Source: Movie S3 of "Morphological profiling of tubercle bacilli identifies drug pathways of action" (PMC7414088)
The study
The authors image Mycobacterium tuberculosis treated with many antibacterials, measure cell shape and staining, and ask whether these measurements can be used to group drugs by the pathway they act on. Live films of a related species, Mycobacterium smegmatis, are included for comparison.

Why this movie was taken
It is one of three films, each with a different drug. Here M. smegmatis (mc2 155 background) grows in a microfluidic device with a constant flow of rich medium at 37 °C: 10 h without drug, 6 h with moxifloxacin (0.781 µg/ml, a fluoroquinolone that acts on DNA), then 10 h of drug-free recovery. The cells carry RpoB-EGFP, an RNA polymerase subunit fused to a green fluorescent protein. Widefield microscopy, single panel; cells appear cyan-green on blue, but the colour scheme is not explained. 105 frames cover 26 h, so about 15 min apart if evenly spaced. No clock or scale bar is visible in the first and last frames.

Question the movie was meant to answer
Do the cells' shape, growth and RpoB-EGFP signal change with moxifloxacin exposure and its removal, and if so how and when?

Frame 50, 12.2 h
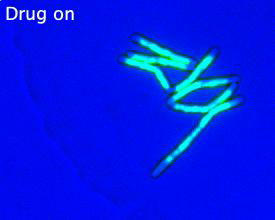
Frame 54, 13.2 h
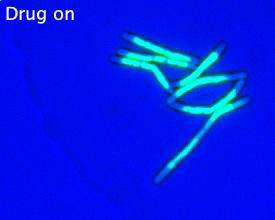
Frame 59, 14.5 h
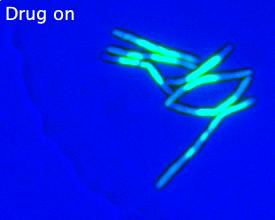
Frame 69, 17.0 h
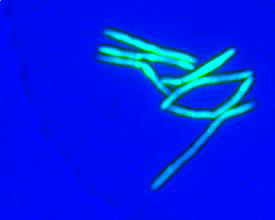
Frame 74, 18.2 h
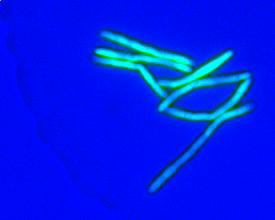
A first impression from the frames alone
Two-stage collapse: polymerase masses compact, then disperse pole to pole. RpoB-EGFP masses shorten and leave long caps by about 14.5 h, then blur and fill those caps from about 15.0 h, in the last cell by about 18.2 h. Compaction alone is expected for fluoroquinolone damage; the later dispersal is less expected and begins with drug still present. It could mark polymerase release from degraded or silent DNA, nucleoid decompaction, or cleavage freeing EGFP from RpoB. The movie cannot separate these.

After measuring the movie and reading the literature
Bacterial RNA polymerase clumps, then spreads, under moxifloxacin
In one film of drug-treated mycobacteria, the glowing RNA-making enzyme drew in from the cell ends in all four cells measured and then spread to fill them over the hours in which the group of cells stopped lengthening; why it spread was not tested.

What this film cannot test comes first: there is no DNA label, no check that the fusion is intact, no viability stain, and no second moxifloxacin film. The cause of the spreading is open. The pattern itself is there, in 4 of 4 cells measured among about eight in one field.

Before drug, RpoB-EGFP forms a beaded, nucleoid-like body. After moxifloxacin begins (label on 10.25-16.25 h) cells keep lengthening while the bright masses draw away from the poles. In the right-hand cell the dark cap grows from about a tenth to nearly a third of the measured segment by 14.75 h; the lower cell is reduced to a few foci.

Then the signal spreads. In the lower cell, the least clipped, variation along the cell falls from a CV of 0.27 at 14.75 h to 0.11 at 15.75 h while the mean barely changes (172 to 166), so there existing signal moves. The right cell's cap rises from 84 to 231 between 14.75 and 16.5 h. The bent cell lags by an hour or more. In the lower cell filling starts near 13.5 h, while foci persist, so the stages overlap. Sharp and diffuse cells share frames, which argues against focus.

The distance between two free tips rises 20 px from 12.25 to 13.25 h, 4 px from 15.25 to 16.25 h, and is flat after about 17.25 h. Arrest and dispersal overlap in the field, but slowing starts before the right cell's cap fills, and I did not relate them cell by cell.

Several measurements are less tidy. Caps dim again after their peak, the whole-field skeleton CV is noisy, and summed green rises 17% over 14.5-16.5 h, so new synthesis is not excluded in clipped cells.

Under rifampicin RpoB contracts into foci that stay discrete. Under ethambutol there is no such sequence, though a cell turns dim and mottled. One film each cannot establish specificity.

Loss of nucleoid confinement is the likeliest reading (about 60%); cleaved EGFP is the main rival.

The source paper only cites the films as showing striking drug differences; its still images were not available. The nearest study, with nalidixic acid and HupB-EGFP in M. smegmatis, saw compaction, recovery on washout and no decondensation, and suggested fragmentation for decondensation in E. coli. What remains new is the spreading of a polymerase label under moxifloxacin, not found in ten searches.

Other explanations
1. Free EGFP or a fragment cut from RpoB, about 20%. For: would fill the cell evenly; EGFP is a C-terminal fusion, validated by fluorescence microscopy in the passages read. Against: in H the foci vanish in about 1 h, needing near-complete cleavage. Not excluded.
2. New RpoB-EGFP in excess of binding sites, about 9%. For: summed green rises 969k to 1132k over f59-67, and E and A caps brighten while their masses remain clipped, so redistribution cannot be shown there. Against: in H the mean does not rise as foci vanish.
3. Membrane failure with passive mixing, about 8%. For: overlaps growth arrest; no viability stain. Against: outlines and cap phase profiles little changed; fluorescence still about 880k at f89. Loss of membrane potential is not tested.
4. Focus, drift, bleaching or display, about 2%. Against: sharp and diffuse cells in the same frame; unclipped parts of H show it.
5. Recovery after washout, about 1%. Against: begins 1-2 h before the label ends; growth does not resume.

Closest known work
PMC6761567 (opened), nearest. Same: M. smegmatis, microfluidic time-lapse, quinolone, nucleoid compaction (HupB-EGFP, to about 27-30% of initial size). Differs: nalidixic acid; a DNA-binding label; growth stopped soon after drug; compaction reversed on washout; no decondensation during prolonged exposure, unlike earlier E. coli reports. Left as new: only the later spreading of an RNA polymerase label under moxifloxacin, in 4 measured cells.
PMC12462666 (opened): E. coli, ciprofloxacin supercompaction; cites compaction then decompaction after UV and mitomycin C. No polymerase dispersal in passages read.
PMC13284718 (opened): genetics of E. coli ciprofloxacin compaction; none found.
PMC6135046 (opened): mycobacterial DNA condensation after antibiotics, including nalidixic acid; reversible, limited to viable cells. DNA, not polymerase.
PMC4488752 (opened): E. coli review; rifampicin contracts then expands the nucleoid. Other drug and organism.
PMC8433163 (opened): M. smegmatis microfluidics; no keyword match.
PMC11237743: search results only, not opened.

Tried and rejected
Global area and skeleton statistics were noisy and clipping-limited, and do not show a clean step; they are reported, not used. Focus, bleaching and display were tested and judged unlikely. A shared washout trigger was rejected, as filling begins with the label on. Tip tracking before frame 48 jumps between cells and was not used. Division was not scored. My earlier claims that dispersal times growth arrest cell by cell, and that it is specific to moxifloxacin, are withdrawn: the first was not measured and the second rests on one film per drug.

